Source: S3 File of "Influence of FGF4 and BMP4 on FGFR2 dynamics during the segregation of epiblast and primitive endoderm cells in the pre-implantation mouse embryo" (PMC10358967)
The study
The authors made a knock-in FGFR2-eGFP reporter mouse and use live imaging, immunostaining and drug or growth factor treatments to follow FGFR2 expression while the inner cell mass of the blastocyst forms two lineages, epiblast and primitive endoderm.

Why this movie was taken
It is the last of three time-lapses that together cover E1.5 to E4.5; this one runs from E3.5 to E4.5. Several live FGFR2-eGFP embryos are in one field, in culture medium at 37°C, with no treatment mentioned. Green is eGFP carrying a nuclear localisation signal and made from the Fgfr2 gene, so it reports which cells express the gene, not where the receptor sits. Grey is transmitted light. Spinning disk confocal; glass tips from pulled pipettes were used to limit embryo movement. Time-lapses lasted 24-28 h; the frame interval is not stated and the printed clock (red) is hard to read. Scale bar about 44 µm (small label).

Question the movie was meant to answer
Which cells of the blastocyst show the FGFR2 reporter between E3.5 and E4.5, and does its level or distribution change over time?

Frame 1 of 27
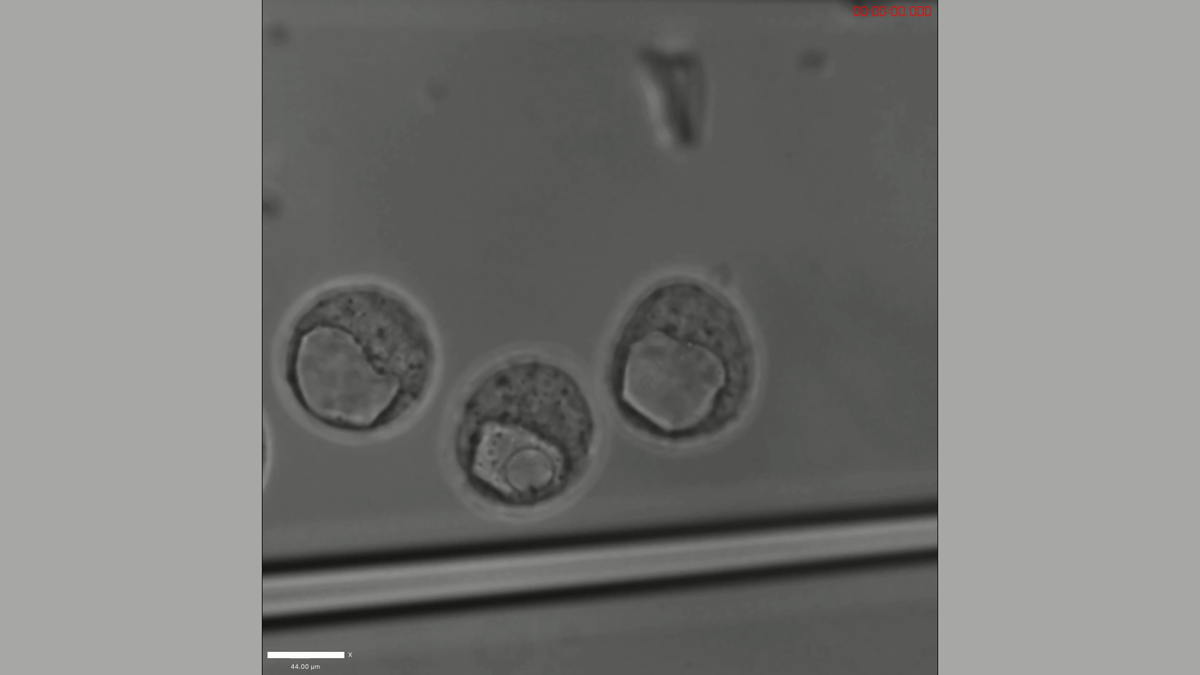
These mouse blastocysts, three in full view, are each building a fluid-filled cavity as their inner cells approach a choice of fate. The outer trophectoderm seals the embryo with tight junctions and pumps sodium inward, so that water follows and fills the blastocoel. The inner cell mass stays attached at one pole. From other work, its early epiblast cells express NANOG and secrete FGF4, which acts through FGFR1 and FGFR2 and ERK to push neighbours toward GATA6-positive primitive endoderm. These fates first appear intermingled, then sort, with primitive endoderm ending up lining the cavity. Trophectoderm also uses FGFR2, so the reporter could appear in both places. Because the eGFP is nuclear, it will tell us which cells express Fgfr2, not where the receptor signals.

At the start, each embryo has a clear cavity capped by thick, granular cells and bounded elsewhere by a thin wall, fitting an early E3.5 blastocyst. They are only about 80–95 µm across and still round, so expansion is probably far from complete. The middle embryo has the smallest cavity, with a rounded, membrane-bound body in it, perhaps a fluid vesicle or a bulging cell. No nuclear eGFP is discernible yet, so expression is either low or below detection in this plane and display.

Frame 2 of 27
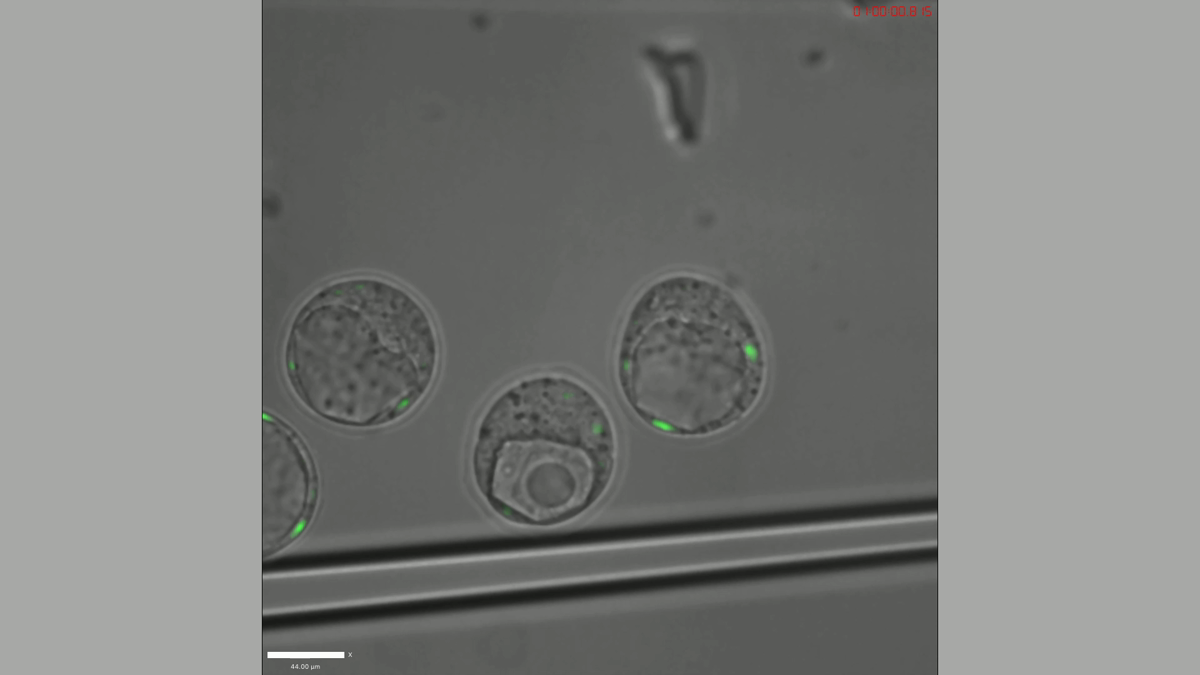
Trophectoderm cells are expressing Fgfr2: nuclear eGFP now marks cells in the outer wall of every embryo, including a fourth at the field edge. The brightest nuclei are flattened against the thin wall around the blastocoel, as expected for stretched mural trophectoderm. Brightness varies between cells, which could reflect real differences in expression or how much of each nucleus lies in this plane. The signal appears in all embryos at once, together with a clear change of focus, so these cells were probably expressing Fgfr2 already rather than switching it on in synchrony. The authors' preceding time-lapse fits this, since its blastocysts already carry reporter nuclei by E3.5.

The inner cell mass is nearly dark. The middle embryo has only faint nuclei at its flank and within its thick cell cap, and one plane cannot assign the latter to inner cells or overlying polar trophectoderm. From other work, epiblast cells secrete FGF4 while FGFR1 and FGFR2 are found mainly in trophectoderm and primitive endoderm [PMC9667143], so this pattern fits a receiving tissue, though the reporter does not show signalling. The rounded body persists in that embryo's cavity.

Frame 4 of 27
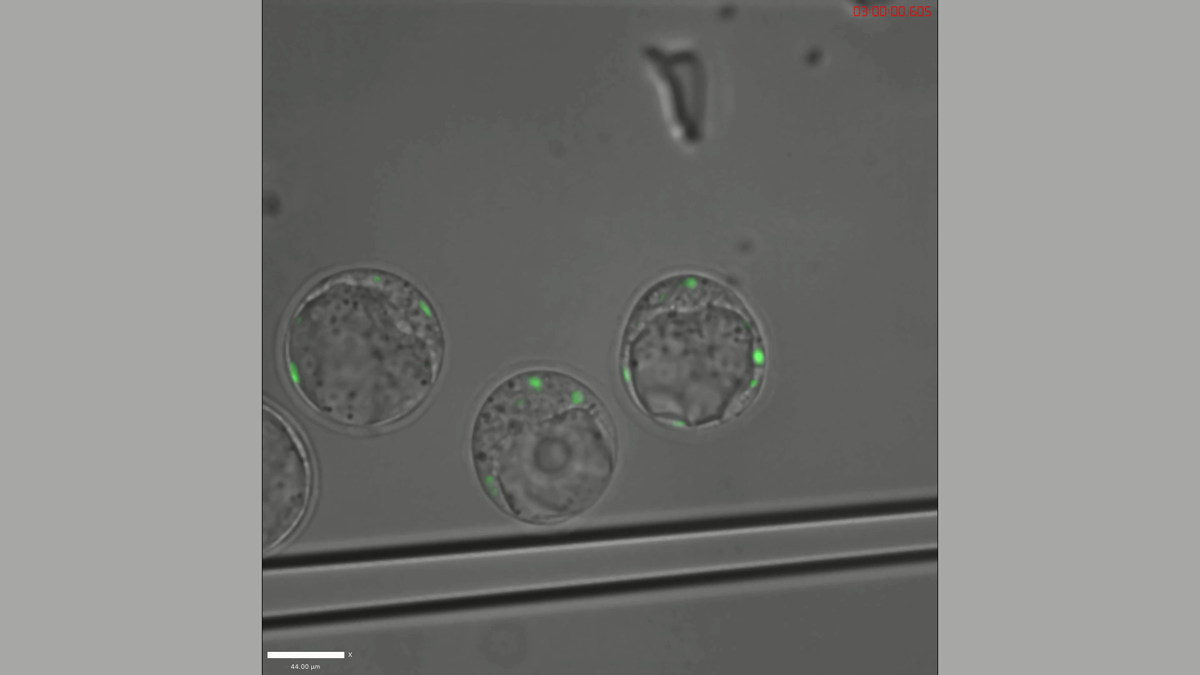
The Fgfr2 reporter now marks trophectoderm over the inner cell mass as well as around the cavity. In the right and middle embryos, a nucleus at the outer edge of the cell cap brightens over successive frames, placing it most likely in polar trophectoderm. These cells lie closest to the presumed FGF4 source, but rotation or focus could also bring an already expressing nucleus into view, as the fourth embryo's bright nuclei have dropped out of the plane. Fainter nuclei deeper in both caps are the first candidates for Fgfr2-expressing inner cells, though their identity is unresolved.

The middle embryo's blastocoel now takes up more of its section, and the left embryo is slightly wider, consistent with continued fluid pumping. The middle embryo's rounded body persists. In the right embryo, rounded bodies appeared briefly beside the mural wall and are gone from this plane, perhaps blebs, fluid vesicles or rounding cells; no division can be confirmed.

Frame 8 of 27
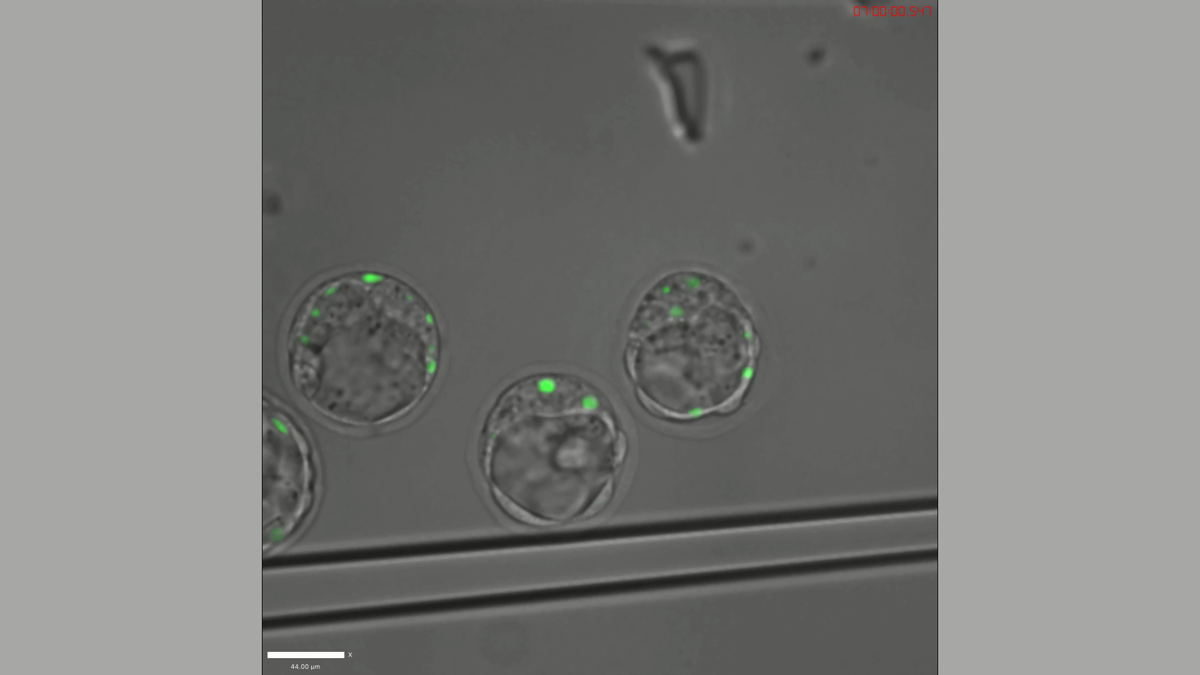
The blastocysts are cycling between filling and sudden emptying of their cavities. The right embryo swells until it nearly fills its zona pellucida, then within one frame its blastocoel collapses: the mural trophectoderm, no longer stretched, bulges into rounded cells and a gap opens beneath the zona. One frame later its wall is smoother and the cavity is partly refilled. The middle embryo expands too, then shrinks with a bulging wall. From other work, rising pressure can outpace tight junctions, often where a cell divides, so fluid leaks until junctions reseal and ion pumping resumes. No division is visible here, and imaging stress could contribute.

Fgfr2 expression persists through collapse. The middle embryo's two cap nuclei end brighter, which could mean reporter accumulation or better focus. In the right embryo, a nucleus now sits deep in the cap near the cavity, a stronger candidate for an inner cell, perhaps future primitive endoderm, although collapse also shifted tissue through the plane. The middle embryo's rounded body has faded from view.

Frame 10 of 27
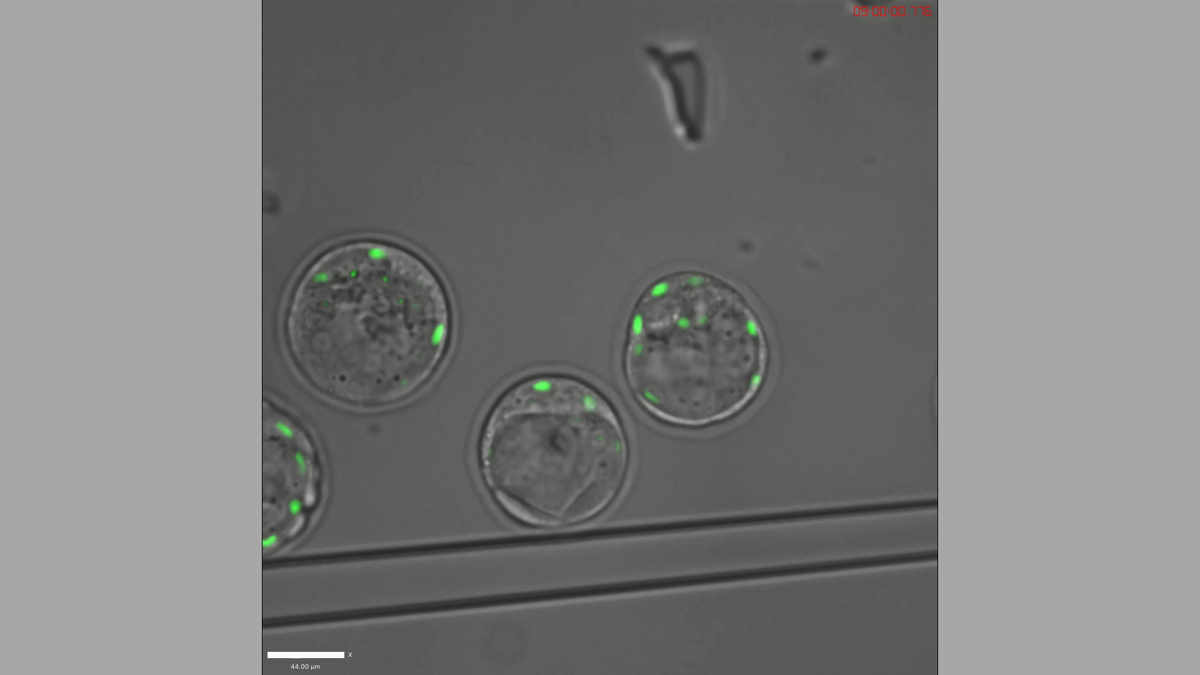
The trophectoderm is resealing and pumping again, so the blastocysts recover from collapse. The right embryo still has a bulging flank one frame on, then its wall becomes smooth and taut. The middle embryo also rounds up, its bulge gone and its cavity pressing a flatter face onto the cell cap. The left embryo swells by several micrometres against its zona pellucida, while the fourth now shows a puckered wall and gaps beneath its zona, probably a partial collapse of its own. These embryos therefore cycle independently, which argues against one shared disturbance.

Fgfr2 expression remains strongest in trophectoderm, and its reporter is building up: the combined signal of the embryos now clearly exceeds that two hours earlier, with the gain in the left, right and fourth. The middle embryo runs against the trend. Its outermost cap nucleus flattens as the embryo refills, supporting polar trophectoderm, and the neighbour dims, probably by leaving the plane. In the right embryo, a deep nucleus fades and then two small ones lie near the cavity border. They remain candidates for primitive endoderm precursors, but this flicker probably reflects tissue moving through the plane. The left embryo's tiny interior spots are too small to assign to intact nuclei.

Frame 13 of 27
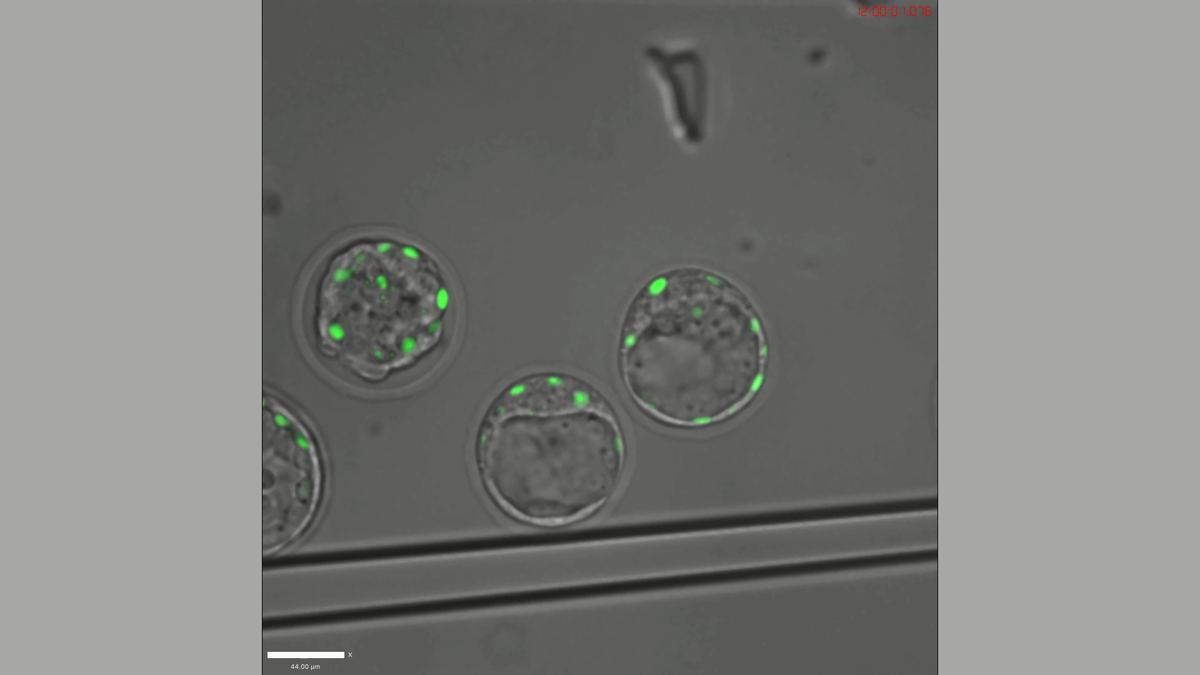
The left embryo now collapses, the largest emptying so far. It fills its zona at about 95 µm, shrinks slightly, then within one hour loses its visible cavity and pulls away from the zona as a mass about 80 µm across, with blunt trophectoderm bulges at its surface. The middle embryo had crumpled along its mural side earlier in this interval, but its trophectoderm has since rounded up around a broad cavity, and the right embryo also refills after a smaller dent. Leakage is thus abrupt, while resealing and pumping restored these shallower losses over one or two hours.

The left embryo's visible reporter nuclei rise from about five to eleven in that hour, which probably does not mean Fgfr2 switched on: as the wall contracts, already expressing trophectoderm crowds into the plane. Its central nuclei could be inner cells or infolded mural cells. The middle embryo shows the pattern more clearly, with bright nuclei along the cap's outer edge, fitting polar trophectoderm, and only faint specks toward the cavity. The right embryo's single dim deep nucleus remains a candidate primitive endoderm precursor, but no continuous reporter-positive layer lines either cavity.

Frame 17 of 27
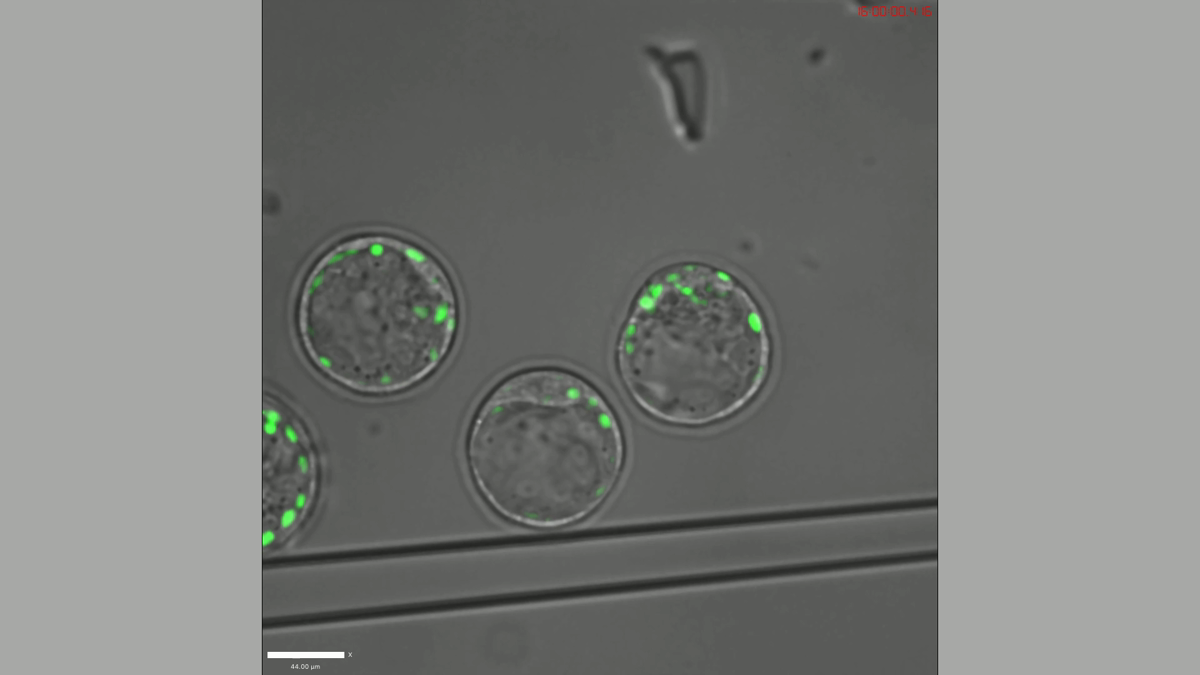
The left embryo's trophectoderm has resealed and pumped its cavity open again, expanding from a crumpled mass about 80 µm across to a taut sphere near 90 µm. This takes about three hours, with a bulge persisting on one flank midway, so a deep collapse needs longer to refill than the shallower ones did. The right embryo dents on one flank and refills.

Most of the left embryo's reporter nuclei again lie flat along the wall, which identifies them as trophectoderm. Crowding is not the whole explanation, however: although the wall is stretched once more, it shows about twice as many positive nuclei and nearly twice the signal that it had just before collapsing. Reporter is therefore probably accumulating in trophectoderm.

The inner cell mass now gives better evidence of Fgfr2 expression. In the middle embryo, small, dim nuclei recur along the cap's cavity-facing edge over successive frames, where primitive endoderm would settle, though continuous tracking is impossible. The right embryo gains several nuclei within its cap in one frame, some deep; because this follows its dent, tissue shifting into the plane is likelier than sudden expression. No continuous positive layer has formed.

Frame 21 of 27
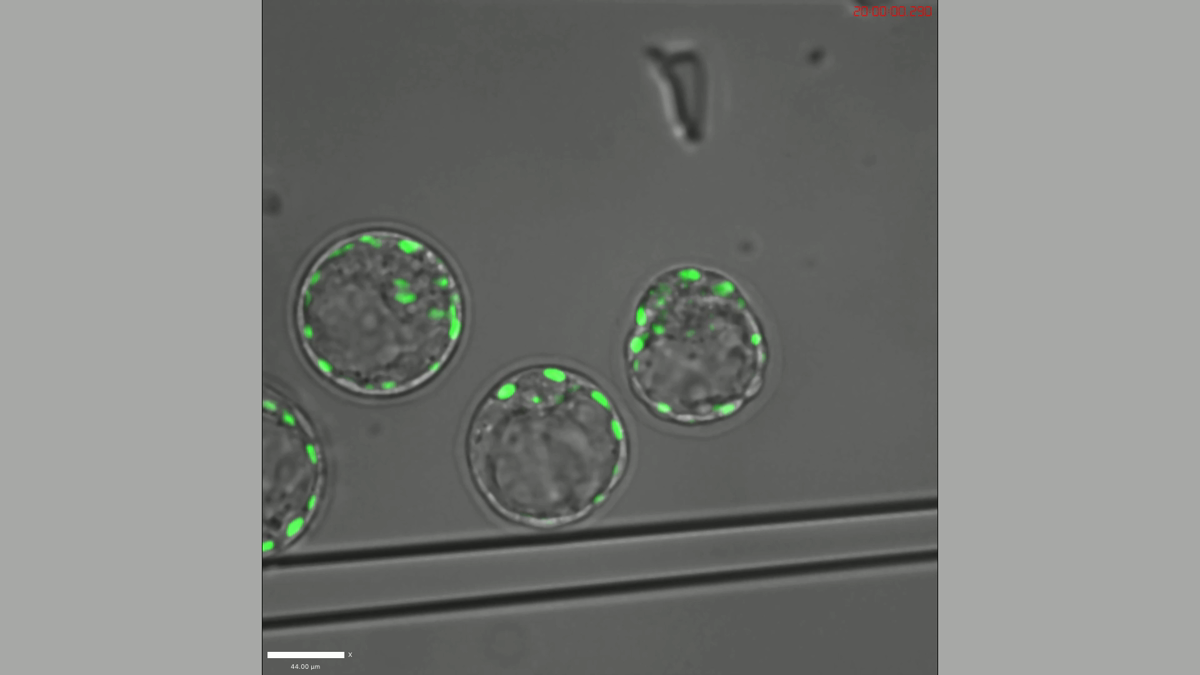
Inner cells at or near the cavity-facing side of the cell mass now look like persistent Fgfr2 expressers, the pattern expected of primitive endoderm precursors. In the left embryo, two or three reporter-positive nuclei stay inside the wall from a brief partial collapse through refilling to full expansion, so infolded mural cells, which I had considered for its central nuclei, are now a less likely explanation. The right embryo dents, partly refills, then shrinks again into a scalloped form that persists. During this shrinkage three small nuclei form a row along its cavity border, and an hour later one remains bright while the other two are faint, the first hint of a cavity-facing arrangement there. Crowding could explain the surge of other nuclei deep in its cap. In the middle embryo, small spots recur deep in the cap; some are irregular and could be partly sectioned or dying cells.

Trophectoderm remains the strongest expresser, and the reporter keeps rising: the left embryo's total signal is about twice that of four hours earlier, although it is again fully expanded. Large polar nuclei appear abruptly over the middle embryo's cap and then stay, suggesting an initial shift of plane followed by stable expression. No embryo shows a continuous positive layer, so sorting into primitive endoderm is not yet demonstrated.

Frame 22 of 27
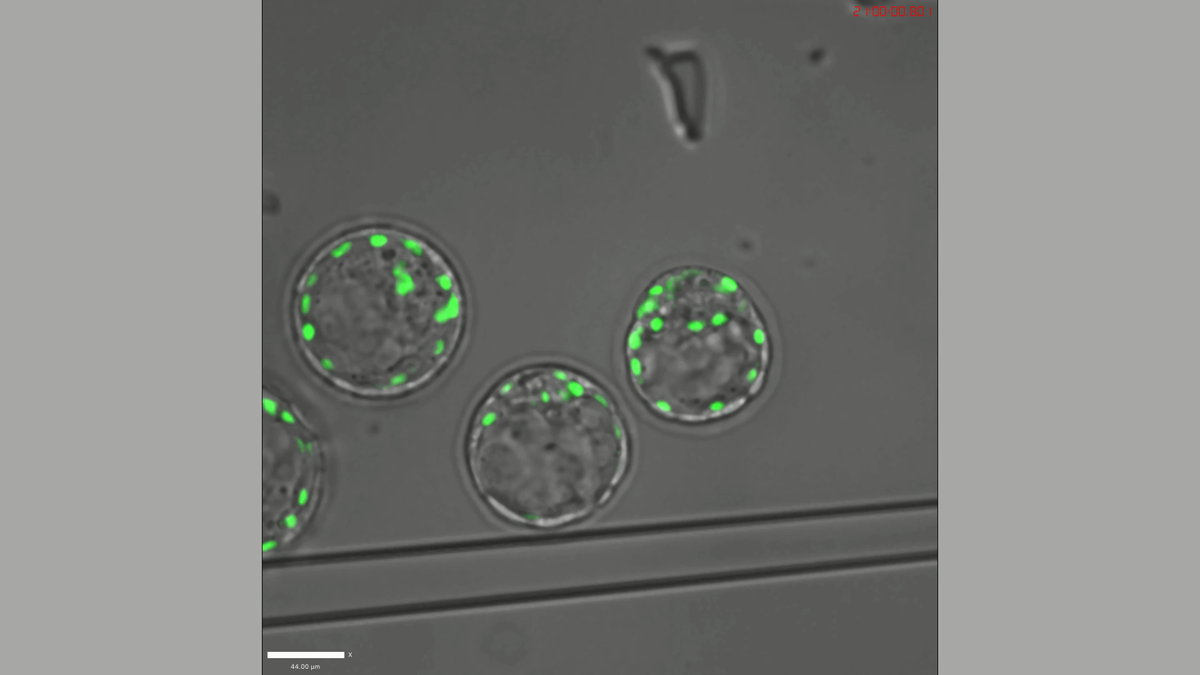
Primitive endoderm is probably taking its place in the right embryo: three bright, compact reporter nuclei now lie in a row along the cavity-facing edge of its inner cell mass, while most of the tissue between them and the polar trophectoderm stays dark. That is the arrangement expected if Fgfr2-expressing primitive endoderm precursors border the blastocoel and Fgfr2-low epiblast lies beneath. The row is not new: a smaller one lay along this border two hours earlier and faded an hour ago. It sharpens as the embryo rounds up and its scalloped wall smooths, so refilling probably brought already expressing nuclei more squarely into the plane. Sorting was probably under way earlier, but the cell movements are not seen. In other work, primitive endoderm cells crawl toward the cavity by actin protrusions and are retained at its surface [PMC11906357].

The left embryo's interior nuclei persist as a larger, irregular patch, probably overlapping nuclei, which strengthens the case for Fgfr2-positive inner cells. The middle embryo's large polar nuclei have given way to a different, smaller set, so my claim that they stay was premature; a shift of plane explains this better than lost expression.

